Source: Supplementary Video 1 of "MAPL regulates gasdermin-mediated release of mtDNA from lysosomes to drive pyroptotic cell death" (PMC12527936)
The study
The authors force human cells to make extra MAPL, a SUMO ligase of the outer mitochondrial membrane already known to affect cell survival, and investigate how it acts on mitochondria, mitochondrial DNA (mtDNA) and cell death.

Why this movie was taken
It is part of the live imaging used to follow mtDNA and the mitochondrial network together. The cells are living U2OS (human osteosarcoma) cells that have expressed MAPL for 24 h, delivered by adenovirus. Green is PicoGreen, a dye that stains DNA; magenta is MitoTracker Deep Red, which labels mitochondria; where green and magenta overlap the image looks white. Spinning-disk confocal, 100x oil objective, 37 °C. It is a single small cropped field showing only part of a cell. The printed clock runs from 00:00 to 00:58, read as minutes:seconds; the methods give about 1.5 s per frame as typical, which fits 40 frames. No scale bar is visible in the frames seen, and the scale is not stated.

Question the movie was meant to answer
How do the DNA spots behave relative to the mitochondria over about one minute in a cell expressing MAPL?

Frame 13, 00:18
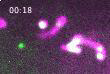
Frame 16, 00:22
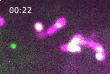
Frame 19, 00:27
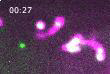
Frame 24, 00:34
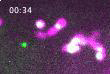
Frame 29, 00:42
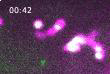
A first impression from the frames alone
The free DNA particle has two movement modes: slow out-and-back creep along one line, and fast runs on other lines. Seen: from frames 13 to 16 the particle creeps outward in similar small steps. It then comes back along nearly the same line in similar small steps by frame 19 and mostly pauses. It makes a fast diagonal run at frames 25–27 and a fast retreat on a different line by frame 31. Neighbouring mitochondria do not share these moves. Established: reversals and stop-and-go runs are typical of cargo carrying opposing motors. Inference: a bare nucleoid would not be expected to carry motors, so a membrane-bound carrier is favoured. The notes do not consider an unrelated DNA cargo: PicoGreen is not specific for mtDNA, and the cells were infected with adenovirus, whose particles also move both ways on microtubules. A genome still inside a capsid may stain poorly, and virus 24 h after infection may be rare, so this is a control to run rather than the leading idea.

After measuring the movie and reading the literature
Freed DNA dot creeps back and forth, then runs
In one movie, one DNA dot that appeared at a mitochondrion crept out and back along a line, paused, then made fast straight runs like motor-carried cargo; what carries it, and whether the slow part is a separate kind of movement, was not tested.

The tests that would settle the mechanism are absent: no microtubule, motor, membrane or DNA-identity marker is available for the moving particle. Everything below concerns one particle in one movie.

A DNA spot is present at the tip of a branched mitochondrion in frame 10 and a spot lies 28 pixels away 1.5 s later. The source paper shows this moment in Figure 3a, mirrored, and reads it as linear release in a mitochondrial-derived vesicle. I found no description there of the following 40 s.

The reader's path is correct. The exit slows from about 28 to 9 to 3 pixels per frame; the spot creeps outward in 2-3 pixel steps until frame 16, returns along the same line, and almost stops in frames 19-23. It then runs 12 and 18 pixels on a straight diagonal and retreats 9 and 7 pixels on another line by frame 31. Fit error is about 0.1 pixel in bright frames. The spot fades and partly returns after frame 28, so the retreat is weaker evidence. Two modes are a fair description, but the steps are too few to separate two modes from a spread of speeds.

The claim that neighbours do not share the movement holds for the fast runs and for three of four neighbours. A small round mitochondrion steps sideways with the spot in frames 12-25 (magenta r = 0.74, green 0.65). This is uncommon among other time windows (0.019 and 0.037), but uncorrected. The green match weakens in frames 16-25 (0.44), and other objects give similar values at wrong lags. It is a caution against calling the slow phase a motor mode, not a finding.

The fast runs look like motor transport at about 0.4 or 0.8 um/s, depending on a twofold scale uncertainty. Vesicles carrying opposing motors do the same in vitro, so the pattern is ordinary. A membrane carrier is inferred from fixed cells. The MIRO1/2 comparison is printed as P = 0.0680 despite 'significantly reduced' in the text, and another mtDNA-stress study found no small free DNA vesicle in six cells.

Adenovirus capsids move this way, but the spot appears at a mitochondrion and fixed foci are low with control viruses. The rho0 control supports this only modestly, because the rise in its wild-type 143b partner was not significant (P = 0.1714).

The other three movies gave 0 of 3 repeats because they lack a long free track. What remains new is one example of familiar cargo motion by a DNA spot leaving a mitochondrion.

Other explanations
1) Slow phase is passive movement of a shared microtubule or local network. For: same-frame steps with 1 of 4 neighbours, common turn at frame 16. Against: that body moves only 0.3-0.4 as far, its main jump has a downward part the particle lacks, 3 of 4 neighbours do not join, green weakens in frames 16-25, similar correlations occur at wrong lags elsewhere, post hoc. About 20%.
2) Tug-of-war or few-motor movement, coincidence with the round mitochondrion. For: known for dynein/kinesin vesicles. About 55%.
3) Confined diffusion in the slow phase. Against: four steps one way then three back along one line with 0.3 px scatter. About 15%; plausible for frames 31-40.
4) Adenovirus particle. For: Ad5 capsids move both ways on microtubules. Against: appears at a mitochondrial tip; fixed foci are low with control and RING-deleted viruses in U2OS (P = 0.0193, 0.0404), and MAPL does not raise foci in rho0 143b cells (P = 0.9528). Weakness of that control: the rise in wild-type 143b cells was itself not significant (P = 0.1714), and plotted rho0 counts are low rather than zero. About 5%.
5) Drift or repeated frames: excluded for frames 8-32. Wrong link at frames 29-31: about 10%.
6) Bare nucleoid: not excluded by the pixels; fast straight runs disfavour it. About 15%.

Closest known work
Nearest opened: PMC10662051 (passages): dynein/kinesin-3 vesicles run, pause and reverse without regulators. Same class of motion; in vitro, no DNA. What is left as new: one example of such motion by a DNA spot after it leaves a mitochondrion.
PMC12527936 (source, opened): same movie; reports the rapid linear release and MDV reading, not the later reversals, pauses or speeds.
PMC5983873 (opened, passages): bidirectional adenovirus motion by dynein and Kif5B; different cargo, early infection.
PMC11970507 (opened, passages): mtDNA passes directly to recycling/retromer organelles with BAX; CLEM of 6 cells found none free or in a small free vesicle; contrasts with the MDV view.
PMC6125338 (opened, passages): vesicles alternate directed and non-directed motion, influenced by myosin-II; no DNA.
PMC7478960 (abstract only): KIF5B/Miro1-linked transport of nucleoids in mitochondrial tubules.
PMC13015778 (abstract only): cargo co-migrating with moving microtubules.
PMC11026068: attempted, not in the open collection.

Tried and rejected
Stage drift (branch shift about 0.1 px while the dot moved 10 px). Repeated frames. Bleaching as cause of dimming (brightness recovers). Enlarged main-movie pixels (noise correlation 0.09 against 0.7-0.8 in the others). Same-frame shared motion with rod, rod tail, left-edge and branched mitochondria (no clear effect). First shuffle p-values (printed 0.000 and 0.004) set aside as too generous; the same-object window test gives 0.019-0.037, uncorrected. Adenovirus as leading idea. Repeats in the other three movies: no long free track.

